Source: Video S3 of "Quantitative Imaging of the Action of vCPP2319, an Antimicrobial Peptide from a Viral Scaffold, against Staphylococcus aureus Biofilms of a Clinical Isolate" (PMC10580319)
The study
The authors test a cationic, virus-derived peptide, vCPP2319, on 24 h-preformed S. aureus biofilms, alone or after α-amylase, an enzyme that digests matrix polysaccharides, and use imaging to examine the bacteria and the biofilm structure.

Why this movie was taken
It is one of four matched movies (untreated, α-amylase, peptide, both in sequence). This one shows a biofilm of a diabetic-foot clinical isolate given 25 µM vCPP2319 alone. SYTO 9 (green) stains nucleic acids of all bacteria; WGA Alexa Fluor 633 (red) binds sugar residues of the extracellular matrix. Single panel, green and red overlaid: sequential confocal xy micrographs, 63× oil objective. The stills for this assay were taken 2 µm above the glass; the movie's depth is not stated. Frame interval, duration and scale are not given.

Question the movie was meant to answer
Do the bacteria in the peptide-treated biofilm change position from frame to frame, and if so how much and where?

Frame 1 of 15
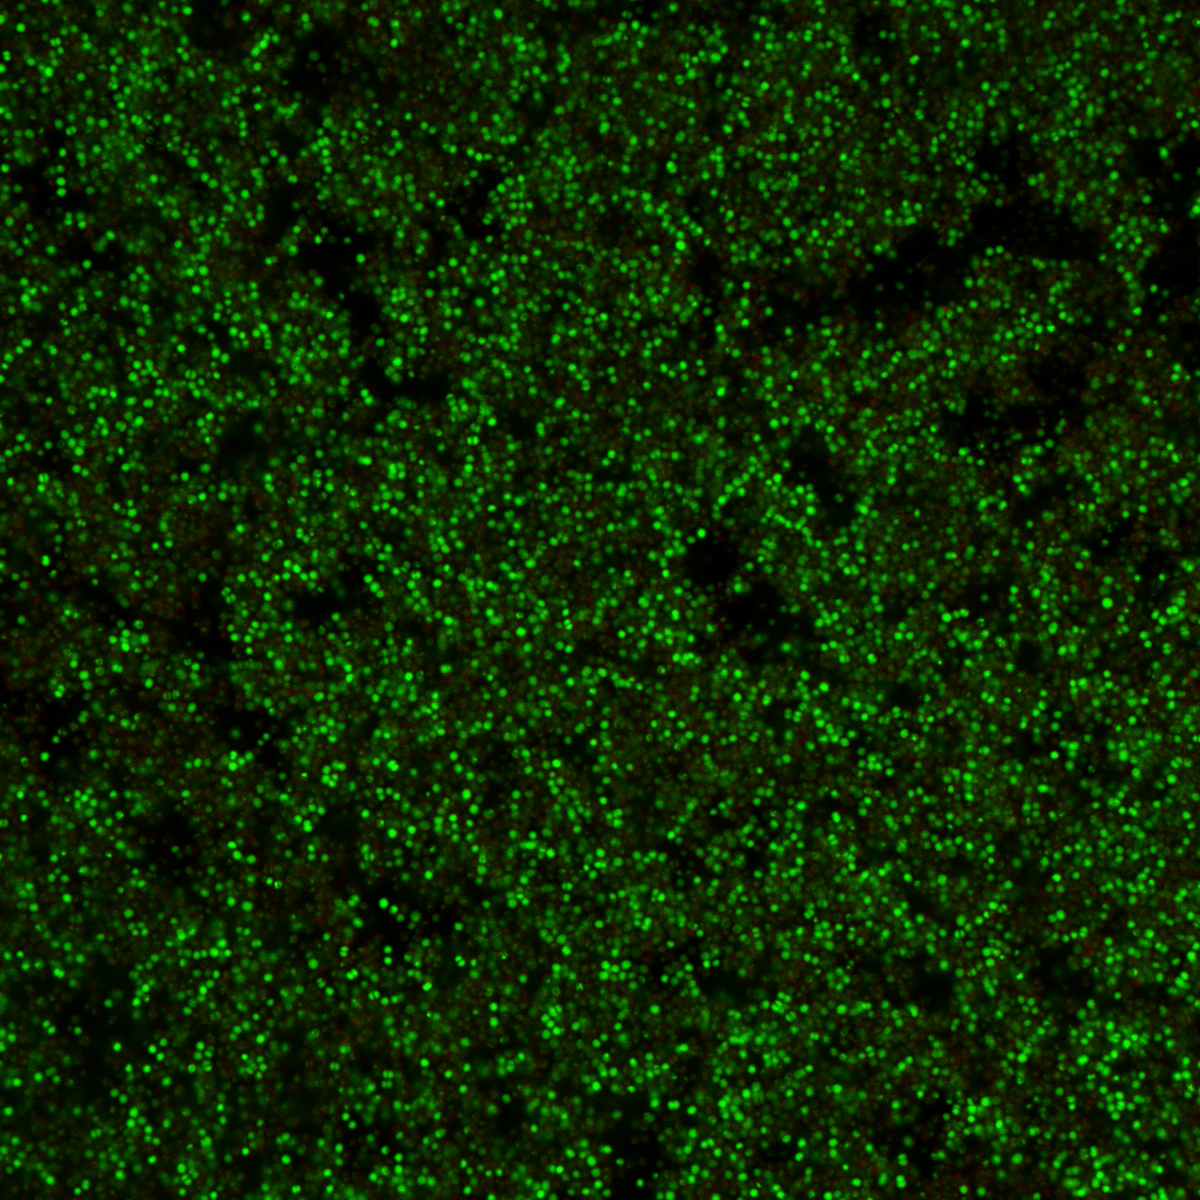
This Staphylococcus aureus biofilm is a crowded community of spherical cells held in a matrix that, in this species, usually contains polysaccharide (PNAG), proteins and extracellular DNA. S. aureus has no flagella, so a coccus that shifts must be jostled by thermal motion, carried by fluid, pushed by growing neighbours or released from its attachments. Frame-to-frame position therefore reports how firmly the matrix and cell-cell contacts hold each cell. vCPP2319 is cationic and probably binds the anionic envelope, and perhaps extracellular DNA; whether it also loosens the community is what the movie can test.

At this moment the treated biofilm still forms a dense, nearly continuous layer. SYTO 9 marks cocci singly, in pairs and in small clusters, as expected of a bacterium that divides in successive planes and stays attached. Irregular, cell-poor gaps interrupt the layer; they could be water channels or places where cells have been lost, and one frame cannot separate these. WGA signal is dim but spread through the whole layer, outlining many cocci as rings, and it nearly vanishes in the gaps. In S. aureus this lectin also binds sugars of the cell wall (PMC7427965), so much of it here probably marks walls rather than matrix. Cells differ widely in SYTO 9 brightness, partly because some lie out of focus. Since SYTO 9 enters living and dead cells alike, intact-looking cocci do not show that the peptide has failed to kill.

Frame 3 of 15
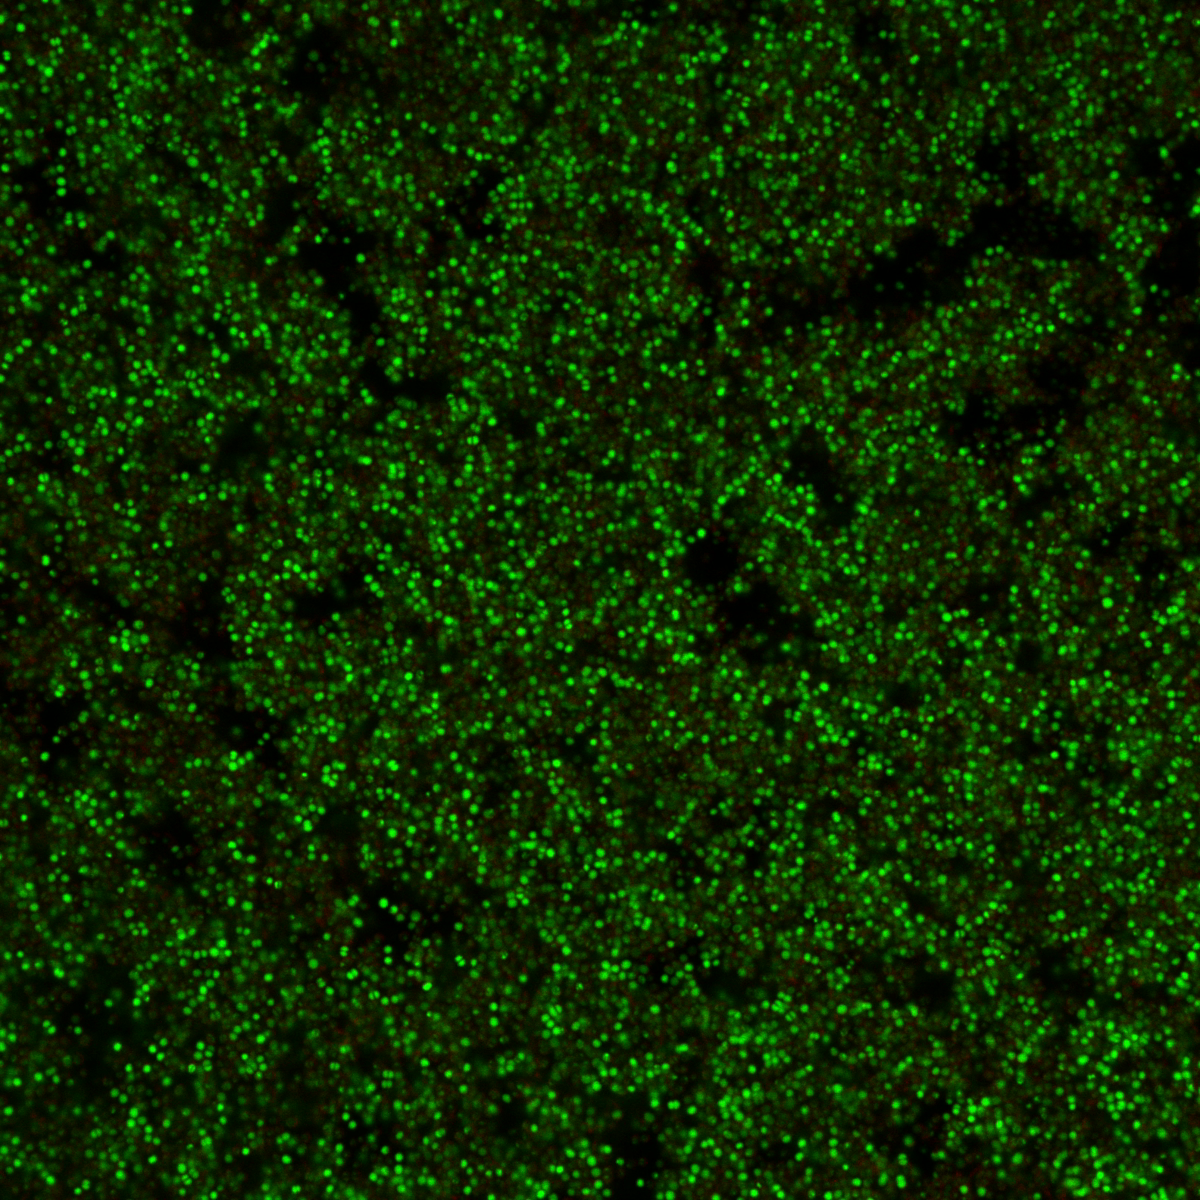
The treated biofilm behaves as a cohesive layer over these three frames, but a very few loosely held cocci already move within it. Recognisable pairs, clusters and gap outlines keep their arrangement, so most cells are held by matrix, neighbours or cells below. One coccus in a loosely packed clearing, however, shifts by about two thirds of a cell diameter between frames 1 and 2 and partly returns by frame 3. A close pair elsewhere tilts as a unit, and a lone coccus in a round gap blurs and dims at frame 3, as a cell rising or sinking out of focus would. Such cells are probably tethered loosely and shaken by thermal motion.

One coccus beside a brighter neighbour loses more than half its SYTO 9 signal without moving sideways, while that neighbour stays bright. Nucleic acid leakage, dye loss, light damage or a move in depth could each explain it. None of this shows whether vCPP2319 is active: killed staphylococci can remain anchored by their walls and matrix, and a cationic peptide might even bridge anionic surfaces, though that is a guess.

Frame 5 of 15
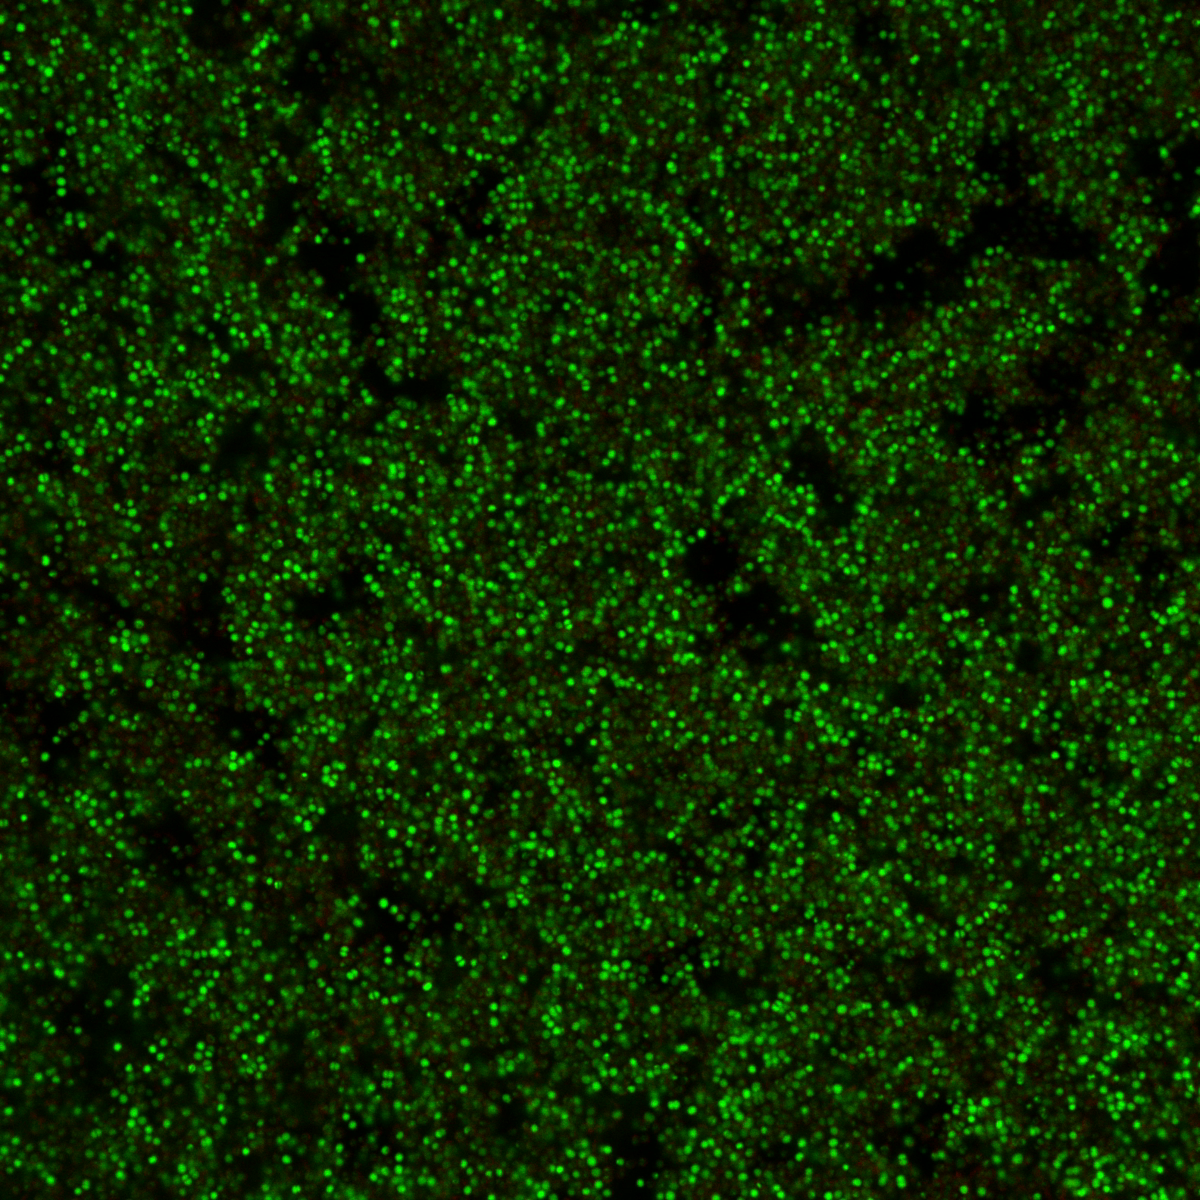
The treated biofilm still holds nearly all its cocci in place through frame 5, while the few loose cells keep moving without leaving. The coccus in the loosely packed clearing now makes only small shifts, and the tilting pair has swung to lean the other way while remaining in contact with its neighbourhood. A free coccus about 1 µm across, suspended in water, would diffuse roughly its own diameter in about a second. If the frames are at least that far apart, which is likely for a confocal scan of this size but not stated, even these mobile cells are restrained, probably by slack matrix strands or by surrounding cells, and the still ones are held tightly. Many isolated cocci at the rims of the gaps belong to the still group.

I see no cocci divide or push their neighbours apart. That fits growth arrested by vCPP2319, but equally a recording too short to catch division. Here and there a single bright coccus is losing SYTO 9 signal in place while cells beside it stay bright. The WGA signal is unchanged, so no matrix or wall sugar is visibly lost.

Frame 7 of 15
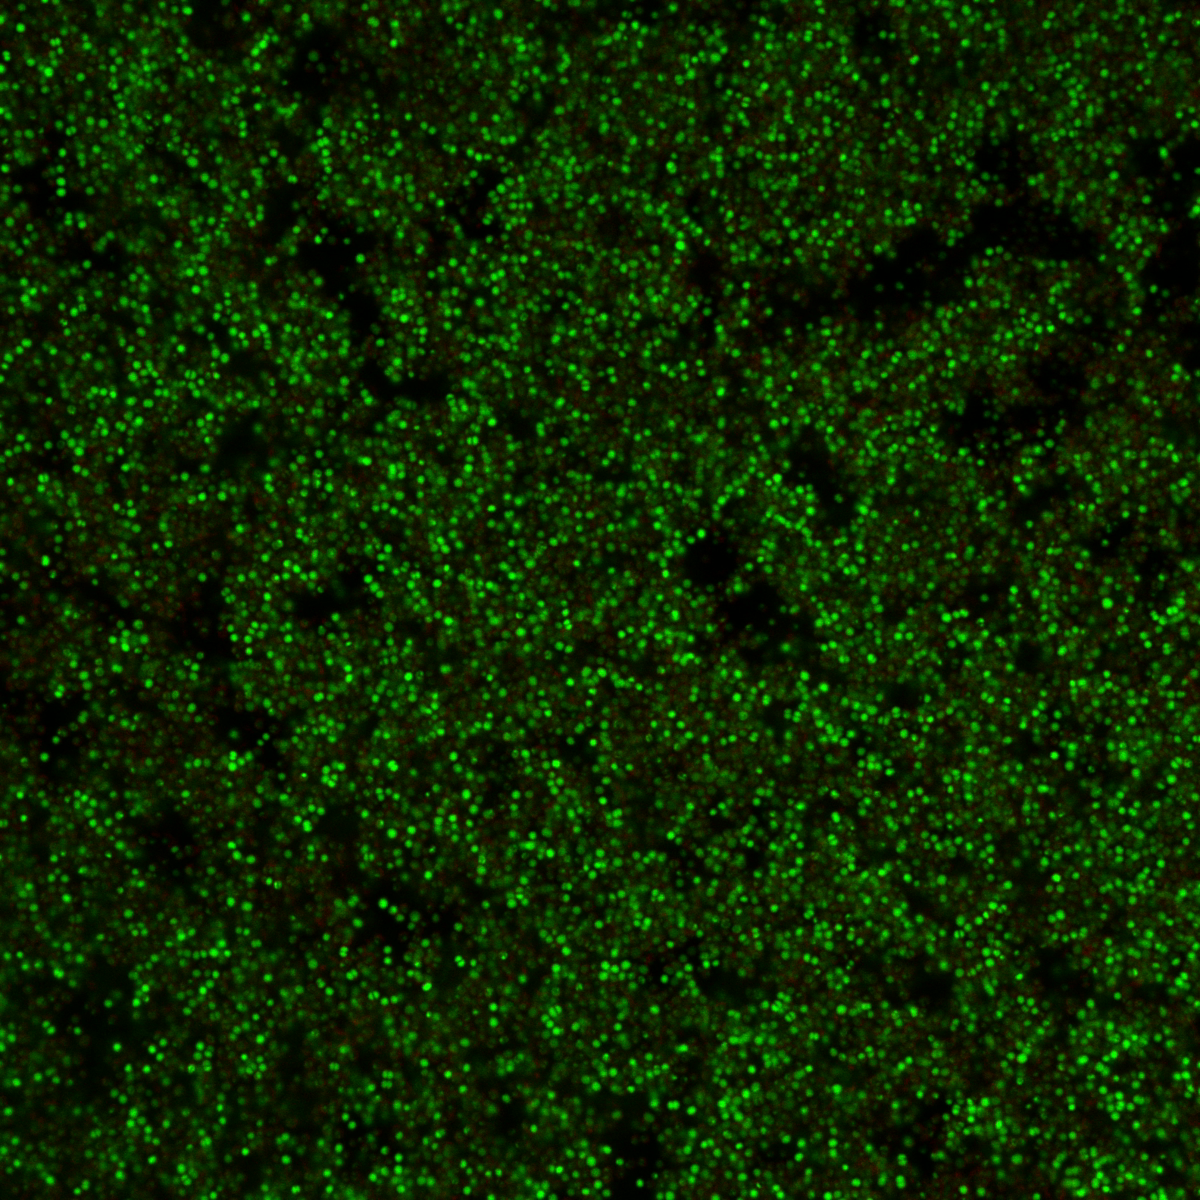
The treated biofilm keeps its overall arrangement through frame 7, yet its loosest coccus makes its largest jump so far, nearly one cell diameter at frame 6, and stops beside another coccus. The tilting pair also flips its orientation at frame 6 and swings back at frame 7. Cocci in the densest patches and along most gap edges keep the same neighbours and spacing, so these are isolated weak attachments and not a loosening of the layer.

Individual cocci are also fading while their neighbours persist. Seven of about 2,600 bright cocci have now lost more than half their SYTO 9 signal relative to the layer, nearly all fading in place. The loss is gradual, over several frames, unlike a sudden burst, and WGA signal around fading cells falls only slightly, so the walls probably remain. A peptide-permeabilised membrane could let nucleic acid or dye leak out through an intact peptidoglycan wall, but light damage to single cells or a change in depth could look similar. The mild dimming shared by most cocci, about 2%, is probably bleaching.

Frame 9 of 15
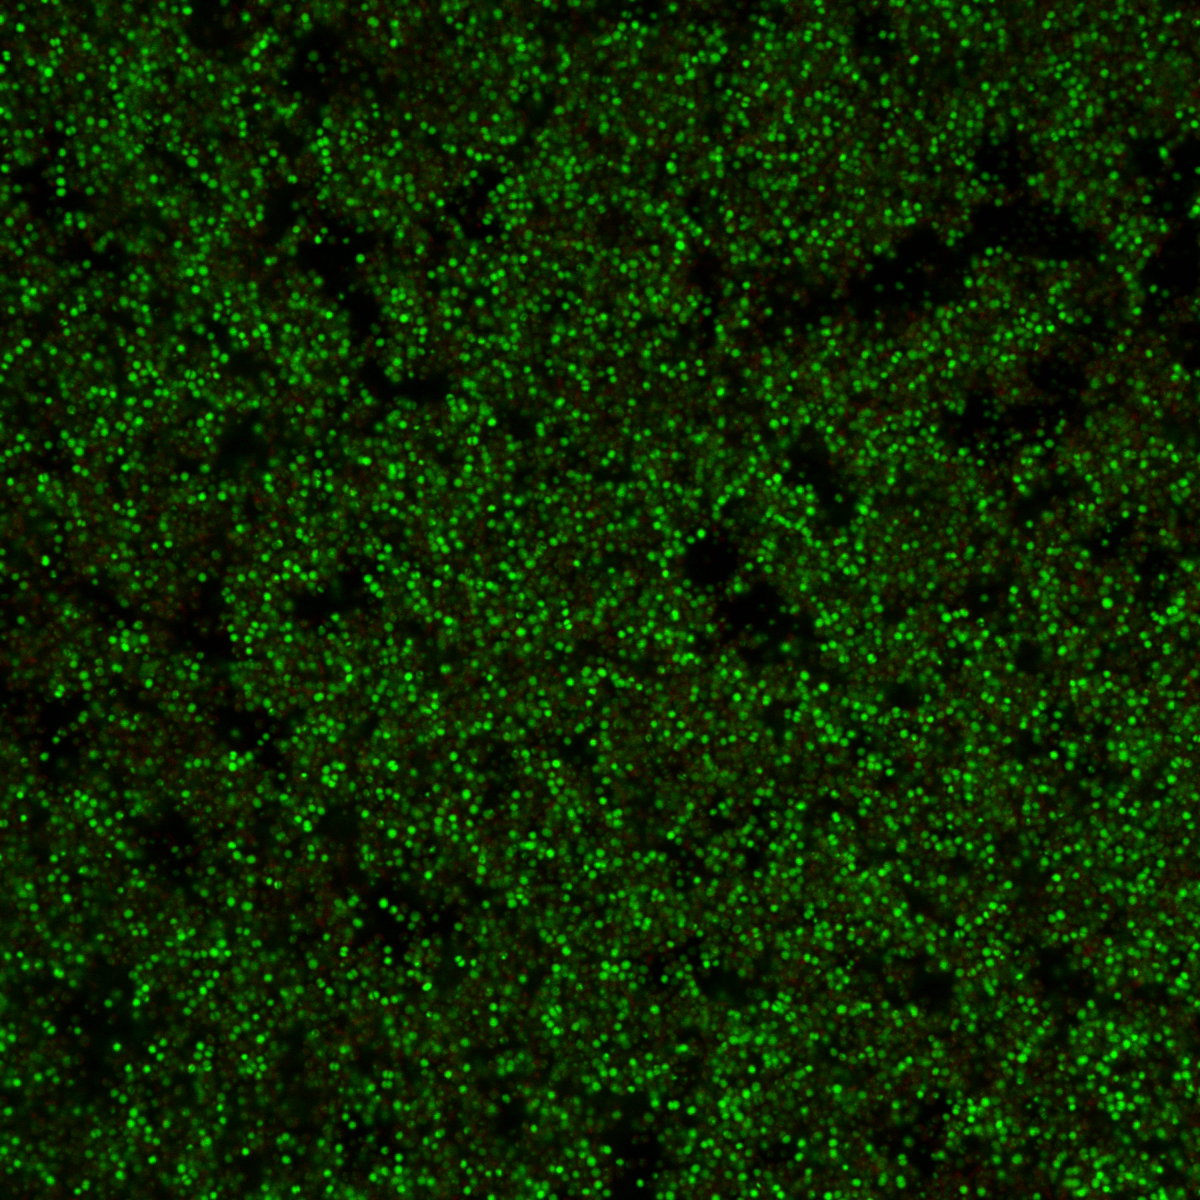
The treated biofilm remains held together through frame 9, but its weakest attachments let a few cells swing widely. The coccus in the loosely packed clearing returns almost to its starting point at frame 8 and then jumps nearly a full cell diameter to the other side at frame 9. Moving back and forth within about one cell diameter is what a coccus on a slack tether, or trapped in a small cage, would do. The lone coccus in the round gap blurs at frame 8 and sharpens partly at frame 9, so its tether probably lets it bob in depth as well. Most other cocci at gap edges do not visibly swing, which suggests shorter or multiple attachments.

The gaps gain no new cocci, so there is no sign of dispersal in this plane, though cells leaving upward or crossing between scans could be missed. Fading continues cell by cell: about 20 of 2,600 bright cocci have lost more than half their relative SYTO 9 signal, including two in the middle of an arc of cocci whose other members stay bright, or nearly so. Whether vCPP2319 causes this needs the untreated biofilm.

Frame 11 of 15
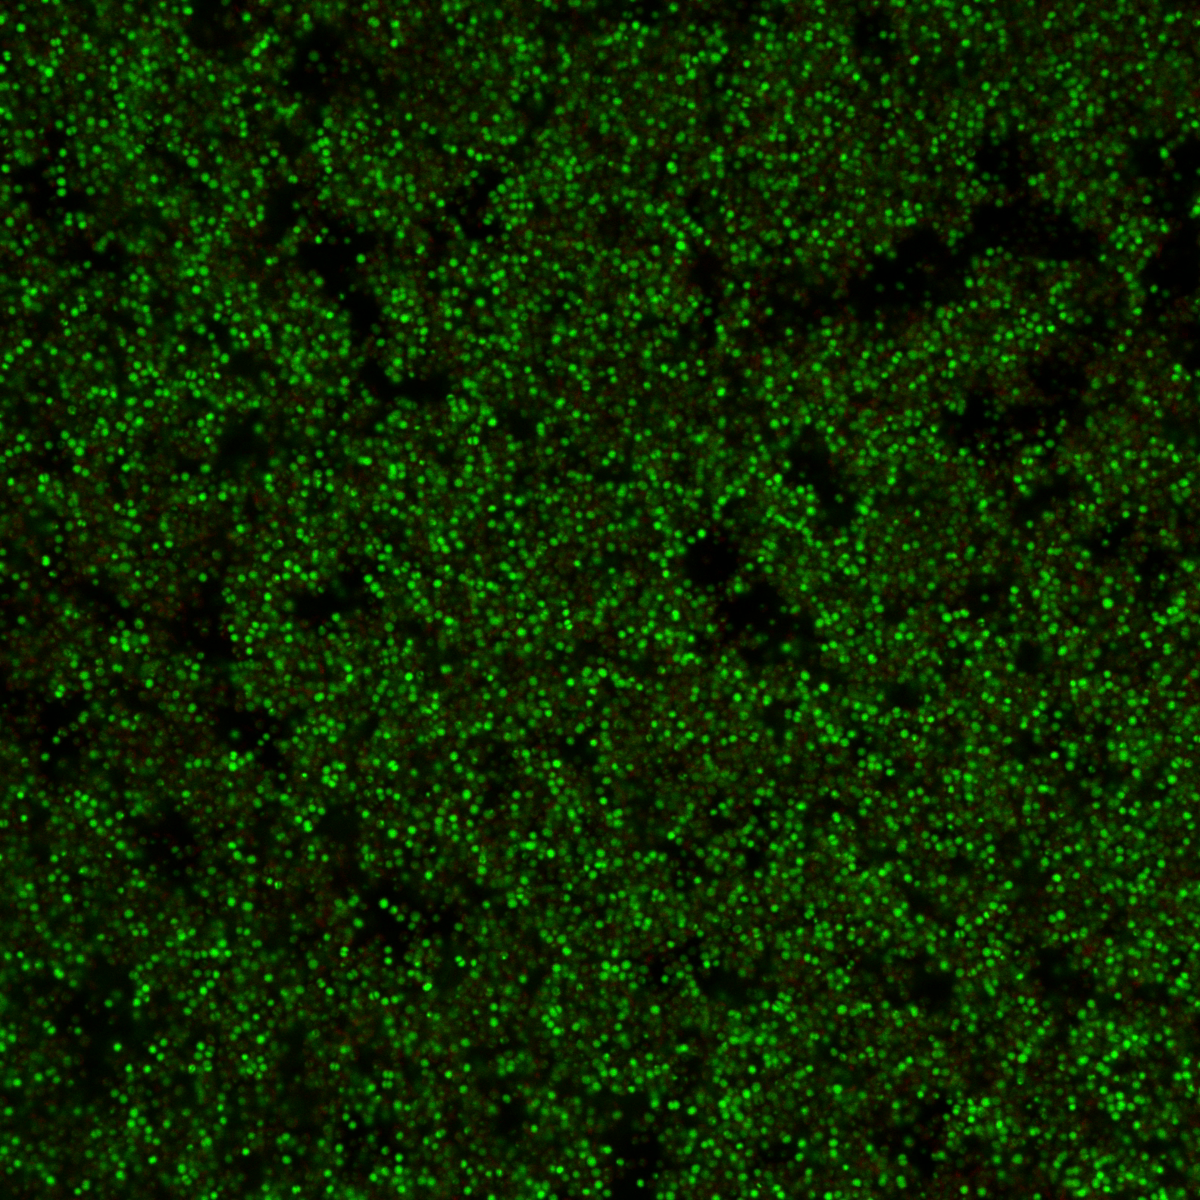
The treated biofilm does not creep or flow through frame 11, so its mobile cells appear caged rather than escaping. The coccus in the loosely packed clearing is back within about a tenth of a cell diameter of where it began, after repeated jumps of more than half a diameter. Its wandering has therefore not accumulated, as it would for a free cell. The lone coccus in the round gap is again in focus. Biofilms are generally viscoelastic: bonds that break and re-form let cells creep. No such cumulative displacement has emerged among the pairs, rows and clusters of the denser layer, which suggests that the bonds holding them outlast the recording so far, although its length is unknown.

About 36 of 2,600 bright cocci have now lost more than half their relative SYTO 9 signal. They are scattered through gap edges and dense interior alike, with neighbours that stay bright. That selectivity argues against a uniform focus shift and fits loss of nucleic acid or dye from individual cells, or cells that bleach unusually fast. The overall dimming, about 4 to 6%, is more likely ordinary bleaching.

